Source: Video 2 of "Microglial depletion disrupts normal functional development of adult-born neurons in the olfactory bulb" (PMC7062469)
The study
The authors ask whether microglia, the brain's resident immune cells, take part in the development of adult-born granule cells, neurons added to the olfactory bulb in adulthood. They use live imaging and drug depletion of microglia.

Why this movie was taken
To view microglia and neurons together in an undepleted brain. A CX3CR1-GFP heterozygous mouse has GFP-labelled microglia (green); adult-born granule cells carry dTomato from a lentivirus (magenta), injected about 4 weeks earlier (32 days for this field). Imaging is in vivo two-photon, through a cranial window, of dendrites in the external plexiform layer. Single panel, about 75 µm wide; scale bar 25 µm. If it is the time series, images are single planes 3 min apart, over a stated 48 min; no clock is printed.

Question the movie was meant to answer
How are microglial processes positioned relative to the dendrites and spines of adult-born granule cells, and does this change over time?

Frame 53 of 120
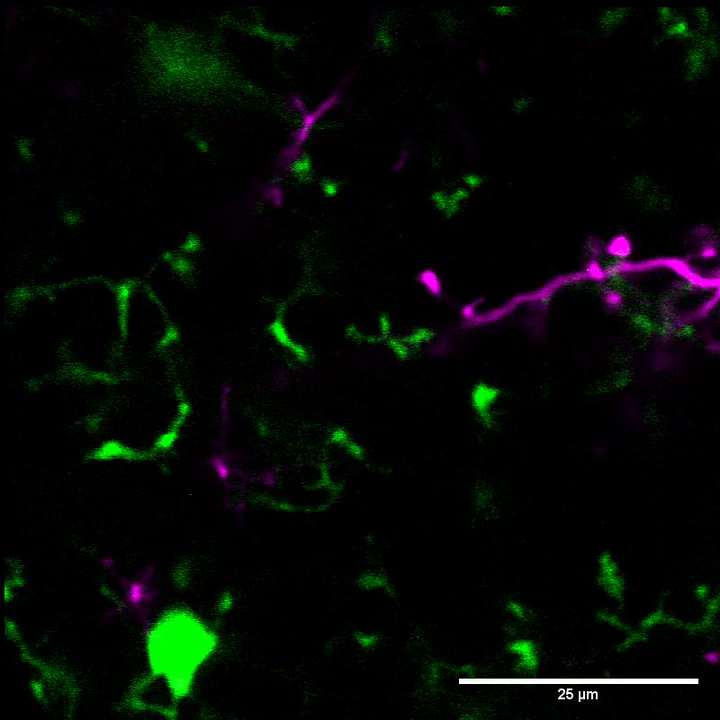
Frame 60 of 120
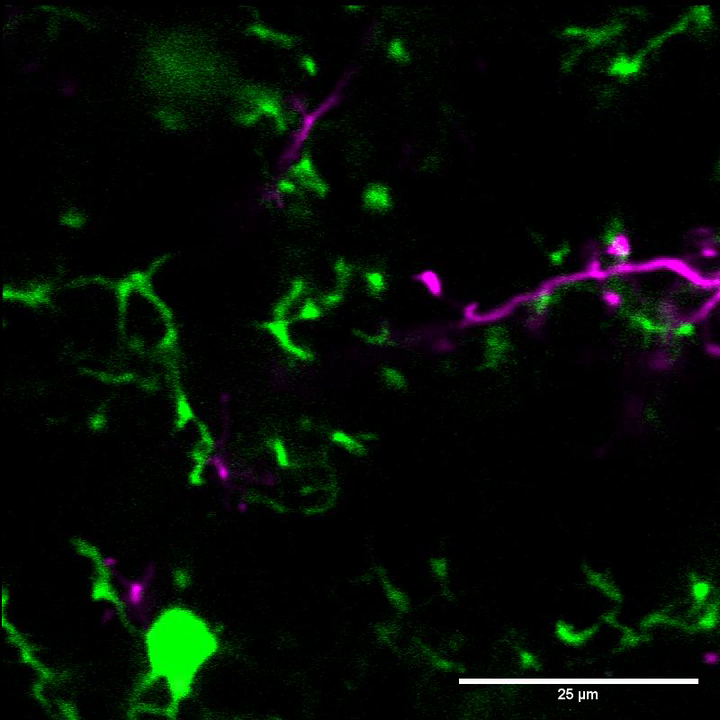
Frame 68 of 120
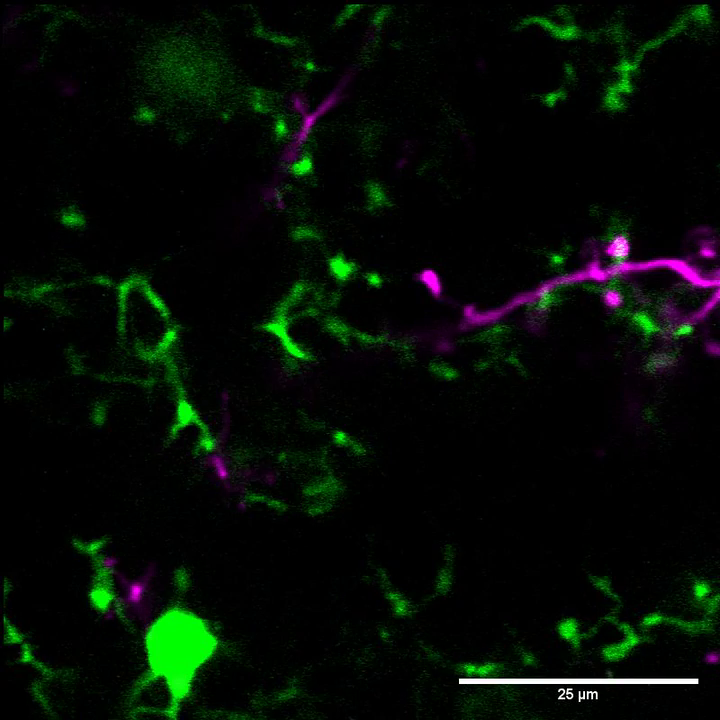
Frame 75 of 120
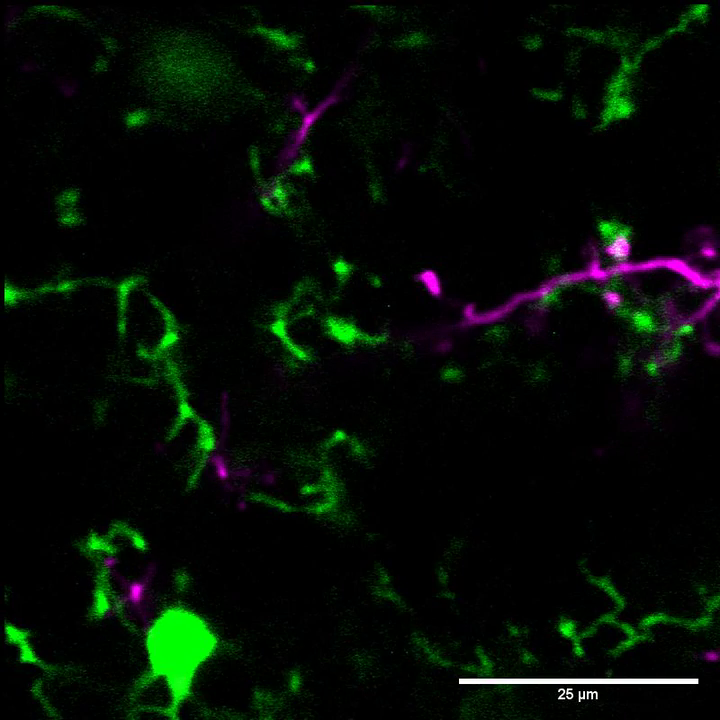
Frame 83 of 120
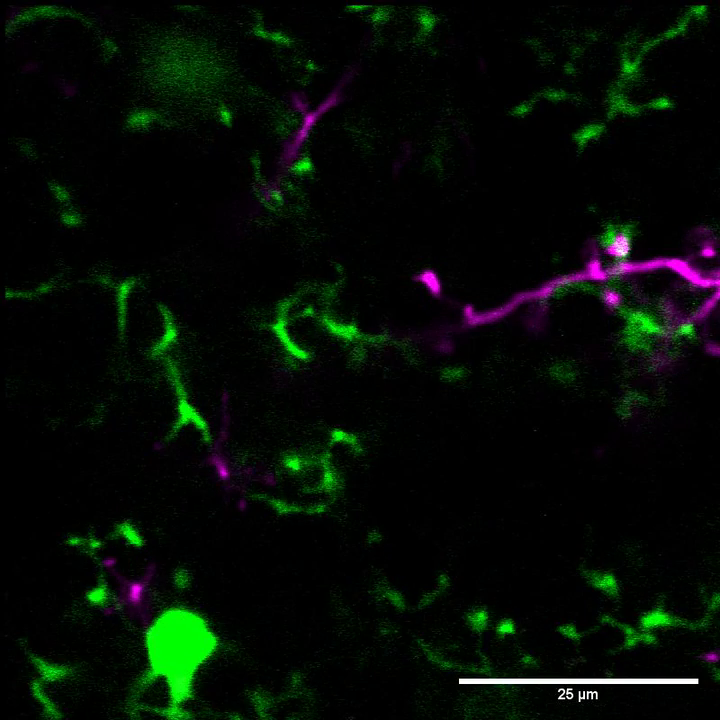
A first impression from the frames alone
A microglial process overlaps one spine head for about 12 min, shifts to one side, then thins without removing the spine. Seen: a GFP strand reaches the lower edge of the head at frame 53 and overlaps it strongly in five distinct images (frames 60-90). A cap forms beside the head by frame 75. At frame 90 the signal concentrates on one side, and from frame 98 only a dim strand remains. Head and neck region persist. Most other encounters here last one or two images. Known: brief and longer microglia-spine contacts are reported in other brain regions. Inference: the process may move over the head surface, or the overlap may come from a process just above or below it. For a granule cell, whose spine head both receives and releases transmitter, such a long encounter could be functional.

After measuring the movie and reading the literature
Immune-cell branch lingers over one nerve spine
In one movie, microglial signal overlaps one spine head of an adult-born olfactory neuron in five successive images (about 12 to 15 minutes) and the spine stays; it is the source paper's own example (Figure 1B), touch cannot be shown in a single plane, and across many spines the paper finds such encounters no longer than chance.

Microglia constantly move fine branches through the brain. Do they single out the synapse-bearing spines of new neurons? The first reader picked one mushroom spine that a branch seemed to hold for about 12 minutes.

Limits first. This is one spine in one field. Touch cannot be tested: there is one plane, the axial point spread is 2.26 µm, and the only z stack precedes the event. Activity was not measured. An unusual dwell time was tested and not established.

What is seen is sound. The file is the time series, with 16 distinct images. Green in the spine head is 4-14 for eight images, 61-121 for five (frames 60-90), then 20-30. The branch comes from below, forms a cap, lies on one side, and thins. A dim overlap lasts to the end of the movie. The head remains; its 13% loss of area is not clearly different from its neighbours, and the parent dendrite loses 8%.

Artefacts were checked. The focal plane stays within 0.6 µm. The whole field brightens 1.55-fold at frame 60, but the head rises 4.4-fold and later falls while the field stays bright. The labelled neurons also carry GCaMP5, yet green at frames 60-90 extends outside the head and follows red poorly, so it is not mainly neuronal; the dim tail could be partly so.

The description needs corrections. In the paper's scoring, which counts a process only in its brightest plane, coverage reads about 0, 19, 2, 14, 19, 42 and 0%. The second overlapping image falls below its 5% limit, so the branch was probably in another plane then. Nor are all other encounters brief: one spine-like object is overlapped for three images and another dimly for seven.

The dwell is the longest of ten labelled objects. At shifted positions that met a process, 6-12% of runs were as long. The spine was chosen for its long encounter, so neither is a fair test. The paper's test on 726 spines is: mushroom spines are met more often than chance (p=0.048), but not for longer (p=0.96) or with more coverage.

The paper shows this same spine in Fig. 1B and names it in the video caption, and reports no spine pruning. Contacts of 5-50 minutes are known in visual cortex. The most likely account is ordinary surveillance, perhaps with close apposition for part of the time. Only the change of side is left over, in one spine.

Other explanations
1. Mostly overlap in depth. For: head exceeds smoothed red 200 over about 4 planes and the strand exceeds half maximum over about 4-5; axial point spread 2.26 µm; paper's coverage about 2% at frame 68 while raw green is high. Against: 14-42% by its brightest-plane rule at 33-39 min. About 0.4 for most of the overlap; very likely for frame 68.
2. Targeted, functional encounter. For: mushroom-spine frequency p=0.048; cortical contact duration follows spine activity. Against: length and coverage not above chance; no activity measured. About 0.1.
3. Partial engulfment. For: cap at 75-83. Against: head persists, size change not separable from neighbours. About 0.03.
4. Separate visits. For: the paper's dip implies a 3 min and a 9 min interaction under its rule. Against: raw green never falls between 60 and 83. About 0.25.
5. Neuronal green. The Fig. 1 virus also encodes GCaMP5. Against for frames 60-90: green extends outside the head (ring 29-59) and correlates weakly with red inside it (-0.11 to 0.30). For the dim tail at 105-113 it is not excluded (0.23-0.38). About 0.03 for the main event.
6. Focus jump or display step at frame 60. For: largest image change, whole-field green up 1.55-fold, and a second spine-like object brightens in the same image. Against: plane steady, head up 4.4-fold and down again while the field stays bright. About 0.03; the onset may be exaggerated.
7. Red bleed-through or repeated images. Against: the same head is dark for the first eight images, head (430,281) is never covered. About 0.01.

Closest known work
Nearest: PMC7062469 (source, opened): same spine, same images, coverage plotted, chance test done. Left over: only the change of side and the dim tail in one spine.
PMC2970556 (opened): juvenile visual cortex in vivo, putative contacts 5-50 min (mean 9±1), spine size changes transient. Same phenomenon and dwell range; different region and age.
PMC9586953 (opened): somatosensory cortex, contacts 4.38 min on average, highly variable, longer on active spines. Differs: cortex, calcium imaging.
PMC5015055 (opened): hippocampal slices, 1.5 min, longer after LTP. Differs: slice, shorter.
PMC9946443 (opened): hippocampus in vivo, contact rate and spine fate at 5 min steps.
PMC5734876 (opened): olfactory bulb adult-born granule cells, putative contacts on 9% of spines; no contact time course in passages read.
PMC6220592 (opened): cortex, contact raises synapse activity; not measurable here.
PMC5964317 (abstract only): trogocytosis and spine-head filopodia in hippocampal cultures.

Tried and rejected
Repeated images, lateral drift, bleed-through: rejected. Focus jump: rejected, plane within 0.6 µm; a whole-field 1.55-fold brightness step at frame 60 is real but too small. GCaMP5: rejected for frames 60-90, open for the dim tail. Specific shrinkage: 0.87 against 0.92-1.21 nearby, in a histogram-matched movie; not supported. Unusual dwell: not established. Depth during overlap: not obtainable from the earlier z stack. My earlier wording that other heads stay dark was too broad: 5 of the other 9 objects had some overlap at threshold 40.

